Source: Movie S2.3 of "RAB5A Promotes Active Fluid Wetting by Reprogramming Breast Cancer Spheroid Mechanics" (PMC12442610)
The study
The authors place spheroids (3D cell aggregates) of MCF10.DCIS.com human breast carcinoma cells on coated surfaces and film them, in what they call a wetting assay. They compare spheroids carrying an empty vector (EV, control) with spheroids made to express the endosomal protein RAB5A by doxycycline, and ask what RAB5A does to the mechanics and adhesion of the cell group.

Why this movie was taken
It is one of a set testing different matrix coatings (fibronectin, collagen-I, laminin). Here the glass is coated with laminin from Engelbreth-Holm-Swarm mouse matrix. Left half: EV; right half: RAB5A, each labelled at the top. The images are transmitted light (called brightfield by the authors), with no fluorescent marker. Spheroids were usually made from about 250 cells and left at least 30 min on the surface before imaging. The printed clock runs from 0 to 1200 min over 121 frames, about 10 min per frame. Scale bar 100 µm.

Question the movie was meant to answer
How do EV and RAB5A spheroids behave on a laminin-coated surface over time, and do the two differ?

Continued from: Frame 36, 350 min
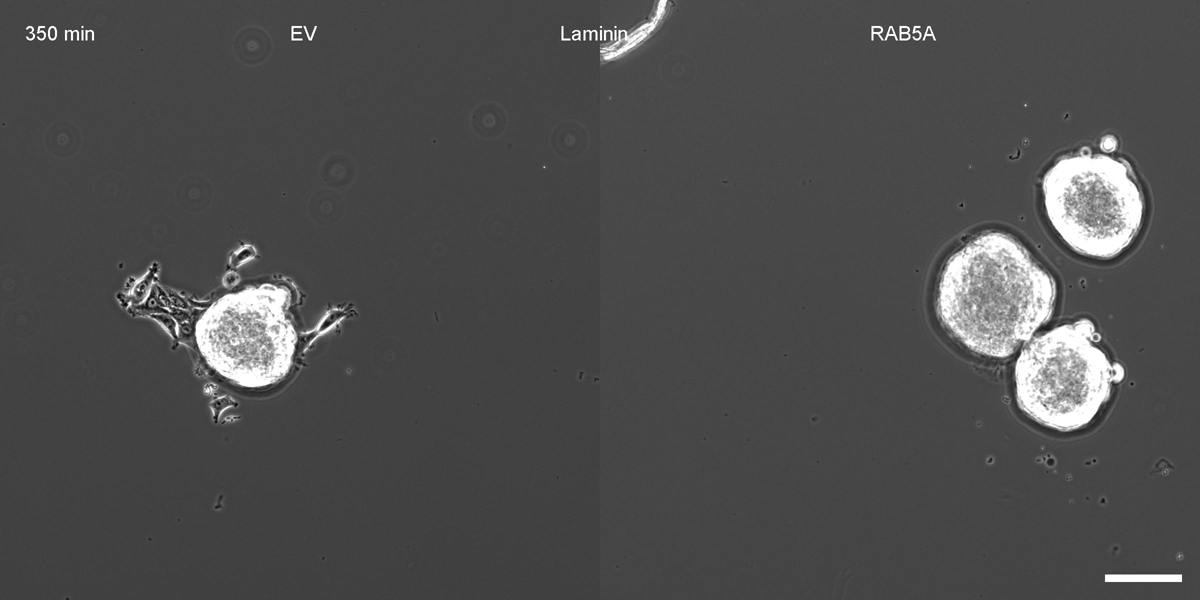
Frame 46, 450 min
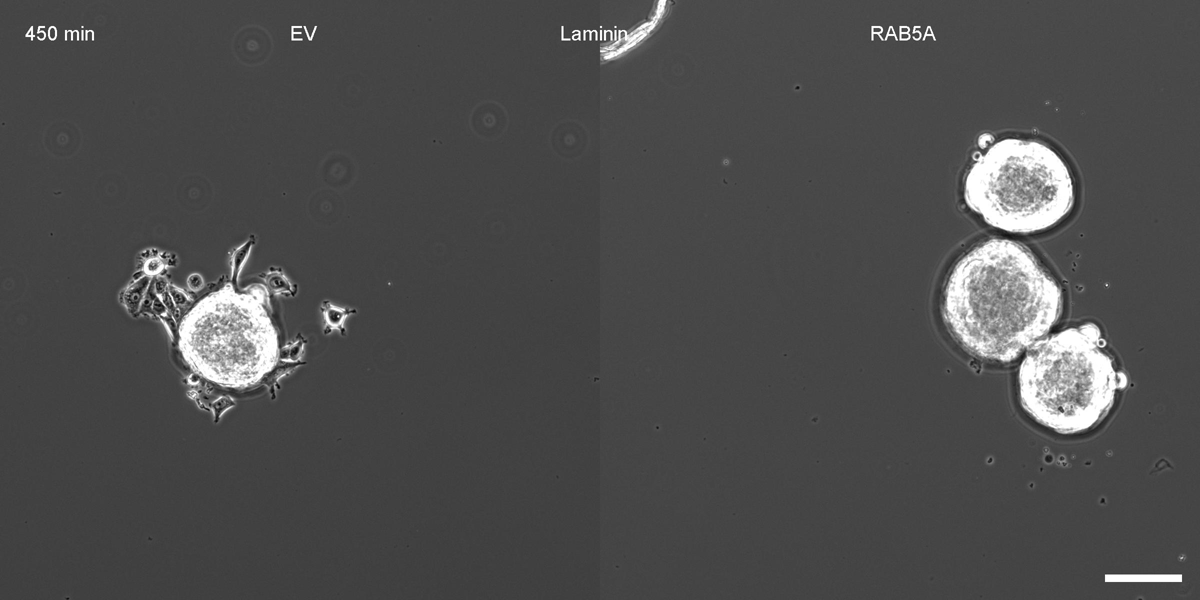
The EV spheroid keeps sending single cells onto the laminin, and its core may now be pulled by those that adhere. The leading cluster's outer edge does not advance, yet the core shifts about 20-25 µm toward it, as expected if anchored cells pull through the cadherin junctions linking them; passive slippage is also possible. On the opposite side, a tethered cell thins its link, rounds up and is free by about 400 min, then holds a spiky, star-like shape on the coating. The cell that shortened at 350 min re-elongates and later touches the core, making adhesion turnover likelier than mitotic rounding. New spread cells appear at other points on the rim, but no sheet forms.

The RAB5A pair stays joined and nearly still, moving less than about 10 µm after 350 min, with no escaping cells. The veil by the cleft contracts by 390 min into a dark, branched knob that stays on the same part of the rim, as expected of a lamellipodium that retracts but keeps a few adhesions. The third spheroid slows, swings over the largest and ends closely apposed to it, without visible merging.

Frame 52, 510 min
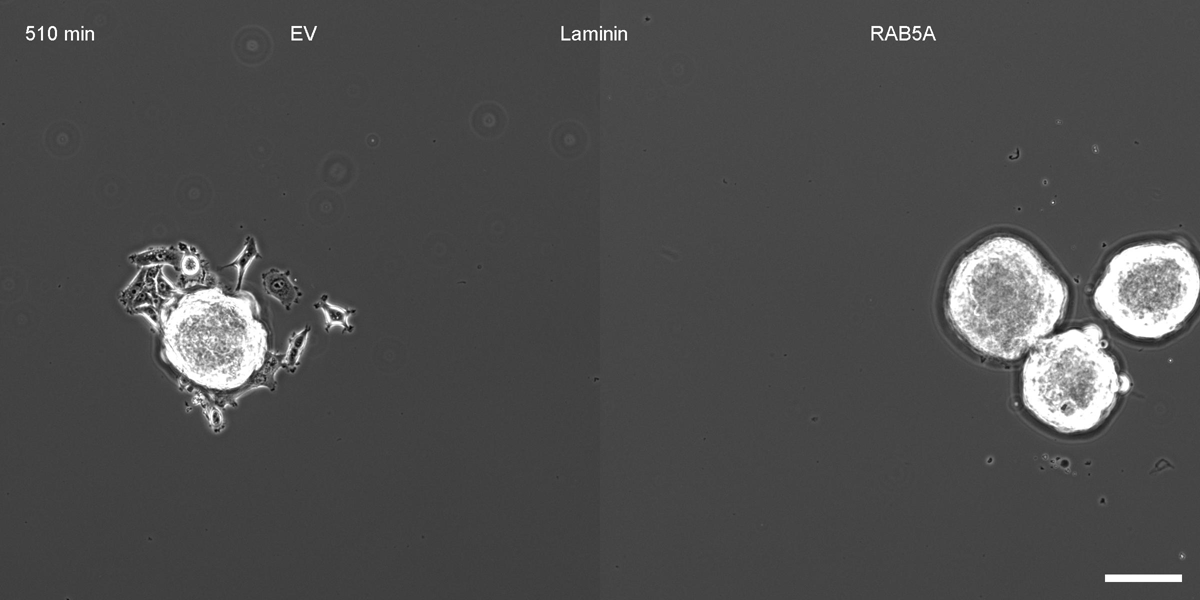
The EV core is probably being pulled by its own adherent cells. It moves another 20 µm or so toward the leading cluster, whose outer edge stays put, while the isolated star-shaped cell on the far side also holds its place. Fixed neighbours rule out whole-field drift, and continued motion in the same direction favours traction through cell-cell junctions over passive slippage. As the core moves away, one trailing cell loses its visible contact and spreads flat, with a single nucleus; others stay stretched along the rim. Within the cluster, the bright front cell stretches into a flat bar by 470-480 min and is compact again by 500-510 min, always as one cell, so it is cycling between spreading and contraction rather than dividing. The core remains a thick bead.

The RAB5A pair shifts only about 5 µm and releases no crawling cells. The knob by the cleft shrinks to small dark contacts, so its one protrusion has largely retracted. The third spheroid separates by 470 min, then jumps roughly 180-450 µm per step (if the same one throughout), so close apposition again made no lasting junction.

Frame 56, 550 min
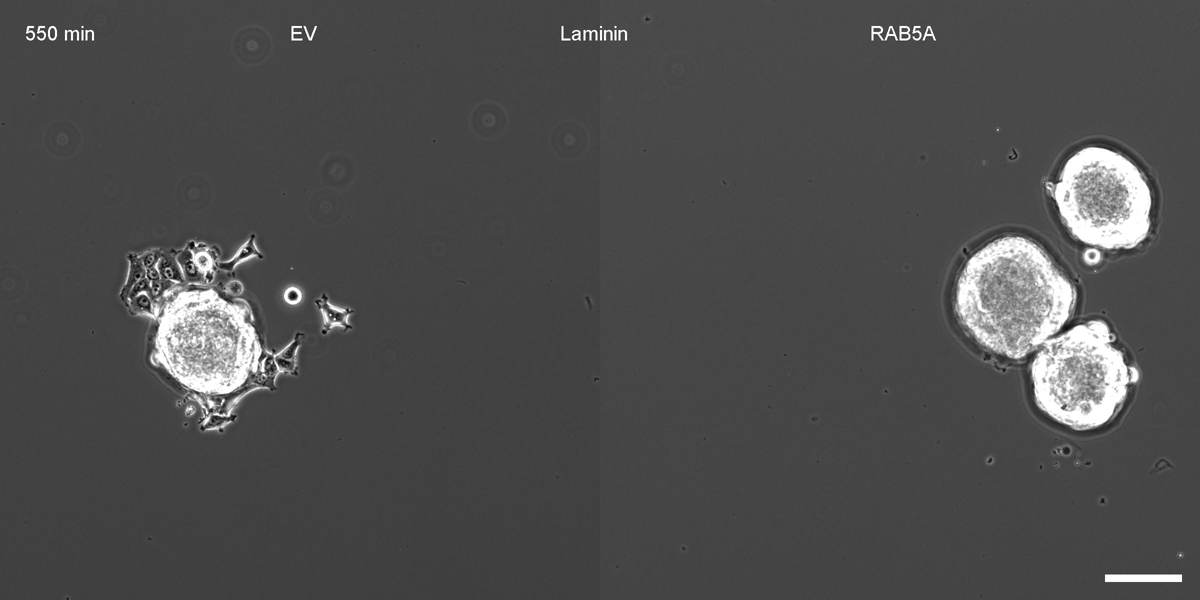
The EV spheroid's escaped cells keep turning over their adhesions while its core stays a thick bead. The flat cell that lost contact on the trailing side is probably entering mitosis: its single nucleus with large nucleoli is sharp until 530 min, becomes indistinct as the cell contracts at 540 min, and by 550 min the cell is a small, bright sphere. Detachment or death could look similar; two daughters would settle it. The leading cells now form a compact, flat patch, suggesting that they hold neighbours as well as laminin. Its outer edge stays put while the core shifts another 10 µm or so away from the star-shaped cell, consistent with continued traction.

Neither paired RAB5A spheroid sheds crawling cells, but the larger one protrudes again. By 530-550 min its contacts beside the cleft re-extend into a ragged strip with dark tips, and a new knob appears on another part of its rim. The pair still slides about 10-15 µm while nearby fixed debris stays put, so these contacts do not yet anchor it firmly. The third spheroid travels roughly 100-260 µm per step with a loosely attached round cell, still floating.

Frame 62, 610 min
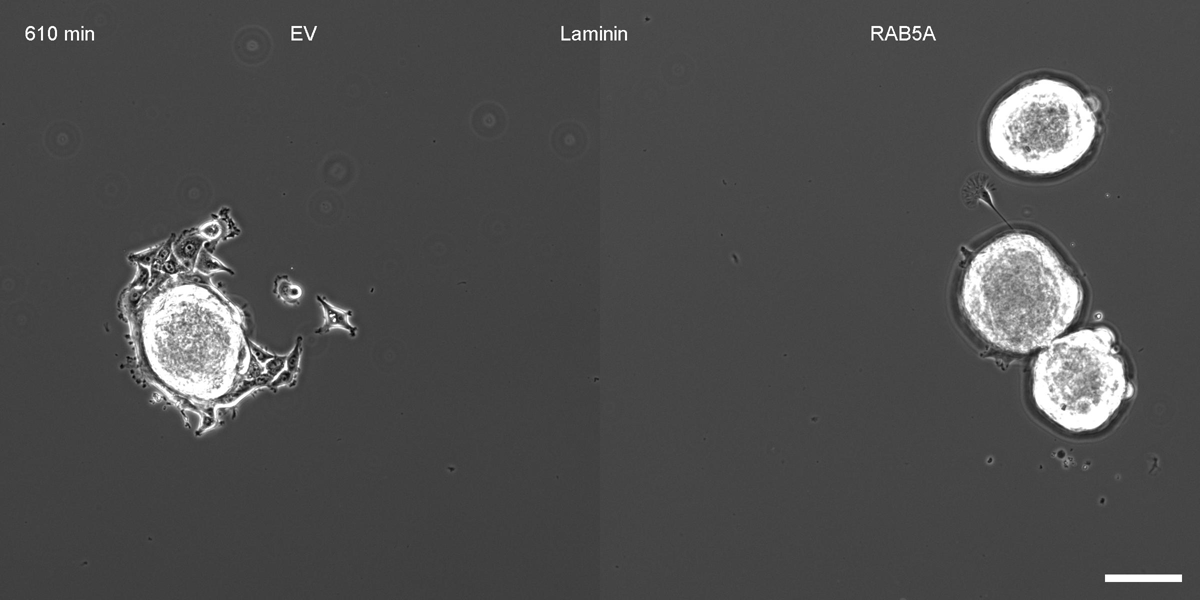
The RAB5A spheroid sends out its first clear crawling cell, so RAB5A expression does not abolish adhesion or protrusion here. A thin fan emerges at its rim by 560-570 min, then widens as the cell pulls away with a small nucleus-like ring at its base, trailing a fine tether to the core. Its front advances roughly 20-30 µm per 10 min. This persistent broad lamellipodium suggests strong branched-actin assembly and rapid adhesion turnover, with the rear held by a retraction fibre or surviving junction. Protrusions near the cleft and knobs elsewhere on the rim also become more distinct. The core stays a thick bead and the third spheroid keeps drifting.

The EV spheroid moves toward wetting: flat cells now skirt much more of its base, while its core shifts another 15 µm or so away from the star-shaped cell. The isolated cell that rounded at 550 min stays spherical until about 570 min and then re-adheres. By 610 min it has two unequal parts, one flat and ragged, the other still a bright bead, which fits two daughters re-spreading out of step and argues against death; separation of the two is not visible.

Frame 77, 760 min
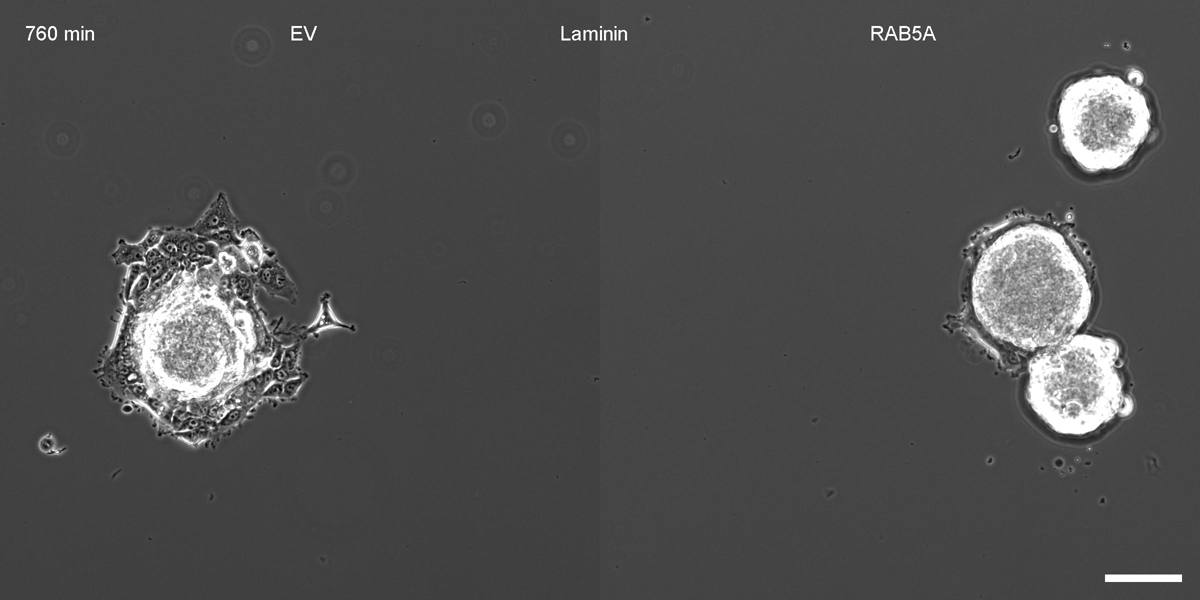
The EV spheroid is now wetting the laminin. Flat cells with visible nuclei surround the core, and its sharp edge blurs into a broad bright margin, as expected if cells leave the thick aggregate for a cohesive basal layer. The two parts of the isolated cell flatten by 640-660 min inside one smooth outline that holds two nuclei, where it had one before rounding. So it passed through mitosis; with no border visible between them, either cytokinesis failed or the daughters stayed tightly joined. They then join the basal layer. The star-shaped cell becomes three-pronged and reaches almost to the sheet, so escapees can be recaptured. One small rounded cell appears to detach.

The large RAB5A spheroid follows, hours later. Its crawling cell stretches the tether to about 130 µm by 630 min, then cell and tether are both gone at 640 min, either recoiled or detached. From about 640 min the lamella beside the cleft widens, a thin fan extends nearby from about 680 min, and spiky protrusions spread along the far rim from about 710 min. By 760 min they skirt most of the free rim, suggesting integrin-based anchorage around the base. The core stays rounded, the joined smaller spheroid sends out none, and the third moves only about 30 µm after 640 min, possibly beginning to attach.

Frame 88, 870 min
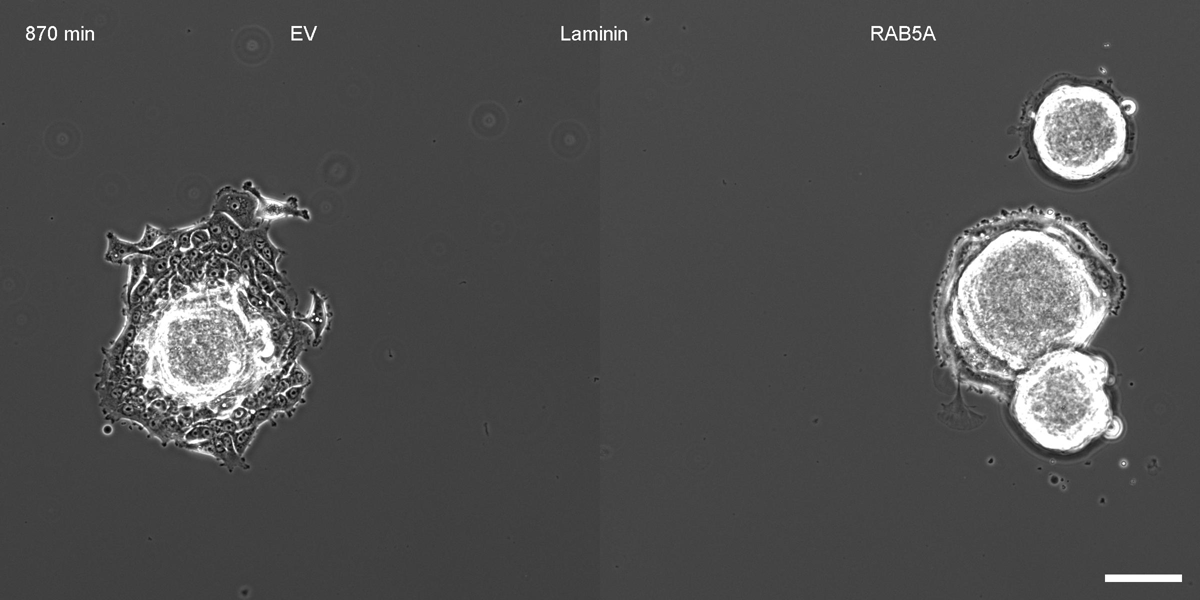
The large RAB5A spheroid is now wetting the laminin as one coordinated front. Its separate rim protrusions merge into a nearly continuous collar that widens on all sides except at the cleft, taking the overall footprint from about 200 to 250 µm. The front stays smooth, fringed with short spikes, and no cell breaks away, so rim cells probably advance while keeping their junctions. The curved bright lines just behind it may be stretched cell borders or contractile arcs. The core broadens too, suggesting the aggregate is flattening rather than only shedding rim cells. Near the cleft a single very thin fan grows out of the front from 770 min and draws onto a narrowing, ribbed stalk by 870 min. It is a lamellipodium outrunning the collar, like the earlier crawling cell but with no nucleus seen in it.

The third RAB5A spheroid slides about 30 µm, then shows its first basal ruffles by 840-870 min, supporting late attachment. The smaller partner still has none.

The EV sheet grows slowly and stays ragged: a rounded cell at its edge re-spreads outward, while the star-shaped cell docks against the margin. RAB5A therefore starts later here but spreads more evenly, though with few spheroids.

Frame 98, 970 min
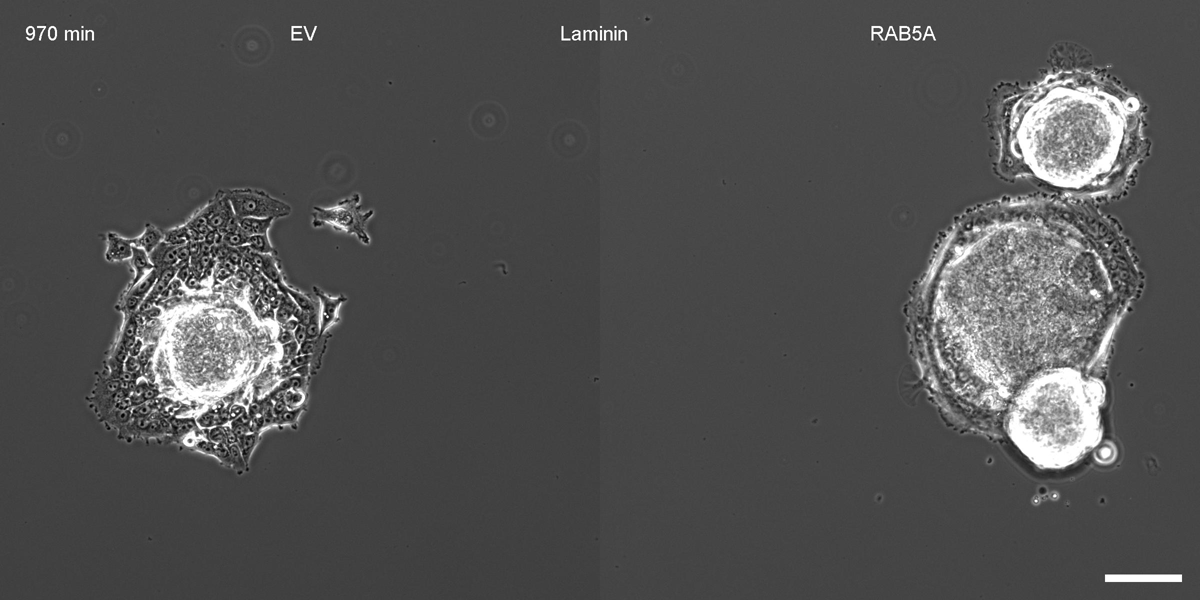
The large RAB5A spheroid is now flattening as a whole, in what looks like true collective wetting. Its footprint widens from about 250 to 310 µm, but the collar keeps nearly the same width because the core spreads too and loses its bright, thick rim. Cells are probably sliding past one another and feeding the basal layer, consistent with a fluid-like aggregate, while edge cells pull through intact junctions. Toward the smaller partner, the edge stays concave and taut, probably under actomyosin tension; that partner is displaced about 25 µm and remains unspread.

The third RAB5A spheroid builds a spiky collar, confirming attachment, and by 970 min its front meets the larger one's; fusion is not yet visible. The stalked fan vanishes between 900 and 910 min, and other thin fans come and go ahead of the fronts, as expected of exploratory lamellipodia that the collar then overtakes.

The EV sheet barely expands and its core stays thick. A rim cell rounds at 890 min but stays linked to the sheet by a thin process until about 920 min, re-spreads, and is separate from 930 min; its process points back toward the sheet at 950 min without clearly touching it. EV cells still escape individually, while the RAB5A fronts remain cohesive.

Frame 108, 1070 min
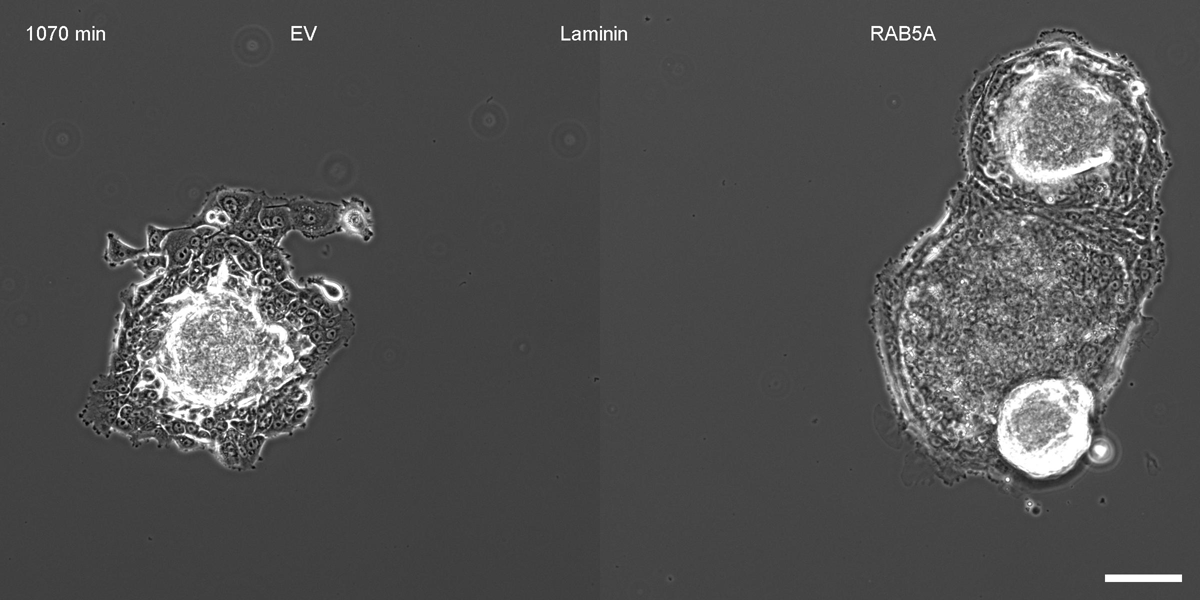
The RAB5A aggregates now flow and merge. The large spheroid's footprint widens from about 310 to 375 µm and its core loses most of its remaining bright boundary, so thick tissue is probably spreading into a thin layer. The third spheroid widens from about 200 to 270 µm. From about 1000 to 1020 min their fronts join under a shared outer edge, and elongated cells line up along the seam, probably compressed there and forming new cadherin junctions; mixing of the two populations is not visible. The third core's bright rim then opens on one side as it begins to flatten. The smaller partner stays rounded, displaced about 15-20 µm.

The EV sheet expands little and its core remains thick. By 1000 min it reconnects with the separated cell, so that escape was temporary; a multicellular arm bridges to it, and the cell later rounds. At the nearby margin, a rounded cell becomes a doublet by 1050 min, consistent with division.

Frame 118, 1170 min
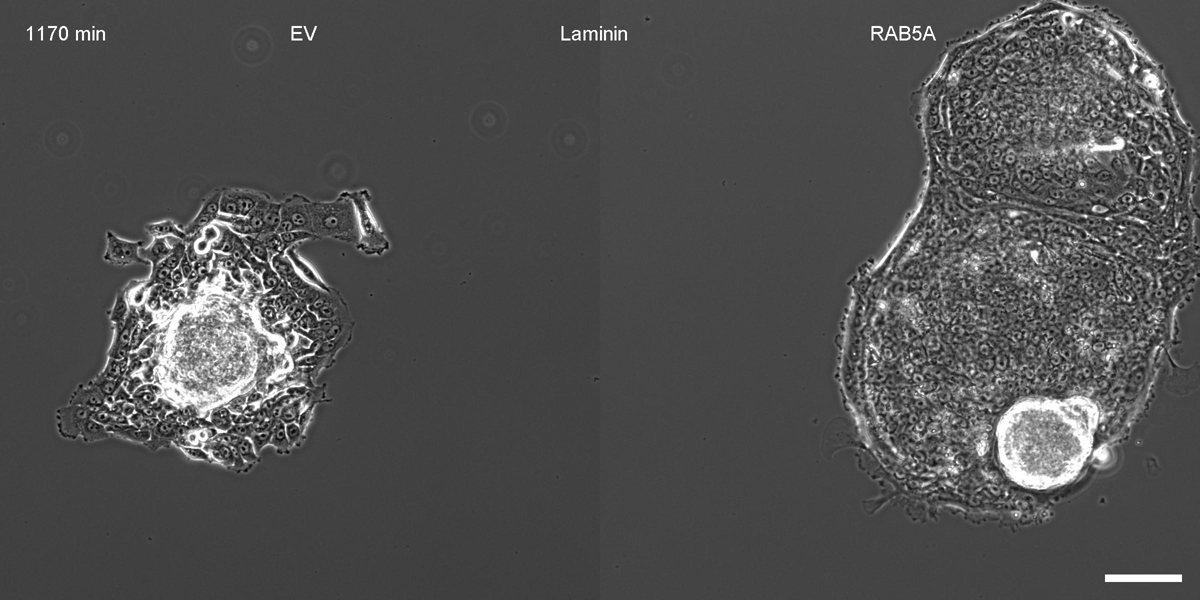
The RAB5A aggregates are completing wetting: the third spheroid now collapses from a thick bead into a thin layer. Its core loses its bright rim by about 1140 min, and by 1170 min nuclei are visible across most of it, leaving only a bright streak, probably a residual fold or mound. Its footprint widens from about 270 to at least 350 µm, reaching the field edge, while the large one grows from about 375 to 445 µm. Inside the large sheet, tissue moves outward everywhere, from roughly 10 µm per hour near the middle to over 20 near the edge, so the layer is stretching as it flows and not only growing at its front. The seam of elongated cells persists, without obvious mixing. The notch between the sheets moves outward behind a taut, bright margin, as expected if actomyosin tension and new cells fill the concavity. The large sheet also advances around the smaller partner, which stays rounded and shifts about 20 µm.

The EV sheet extends only locally, about 30 µm at one corner, around a thick core that shows no net outward movement. The rounded cell on its arm re-spreads. Three other cells become doublets, at 1110, 1150 and 1170 min, the first two after clear rounding, so cells are dividing in EV, but the core does not flow outward.

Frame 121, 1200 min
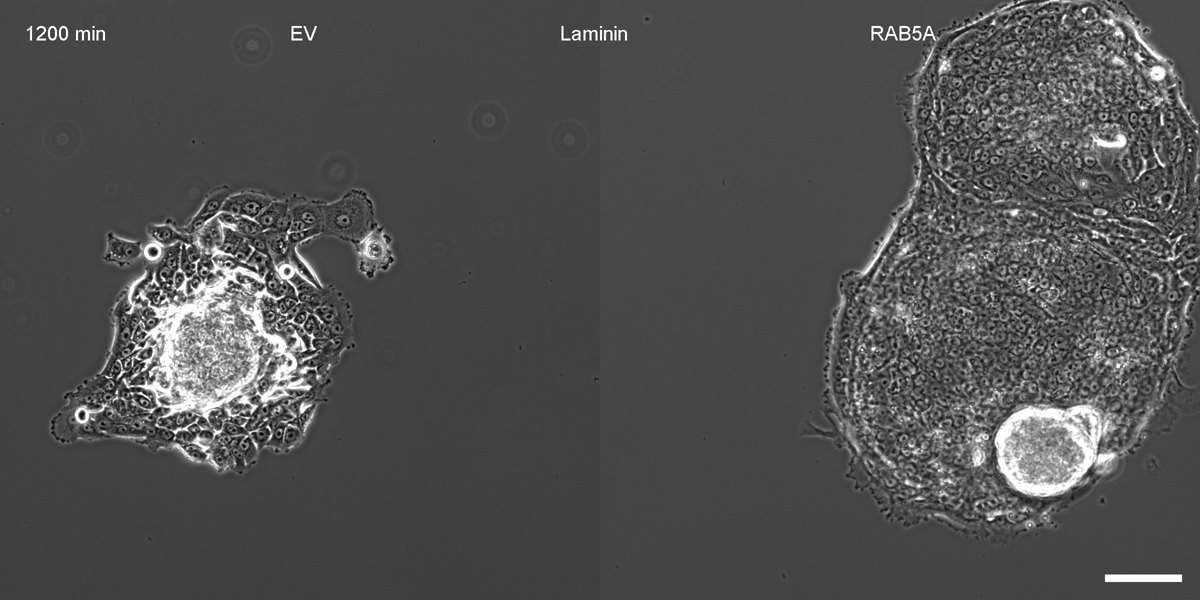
The RAB5A tissue is still wetting the laminin as a cohesive layer. Its free edges advance another 10-15 µm, and the large sheet is now roughly three times its starting diameter. The third spheroid's bright streak shortens, as expected if the last mound is sinking into the layer. The seam persists, and the smaller partner stays round, so RAB5A alone does not guarantee spreading; lack of access to laminin may hold it back.

The EV footprint hardly grows. Its two latest doublets flatten into the sheet, supporting division, and three other cells round up, probably entering mitosis. The arm's elongated tip cell contracts into a compact, spiky body. The thick, bright part of the core keeps its size, so this tissue still shows no sign of flattening.

Overall, EV starts earlier but spreads raggedly around a persistent core, whereas RAB5A starts later, then flows collectively, probably through easier cell rearrangement and adhesion turnover. Few, differently sized and merging spheroids limit the comparison.

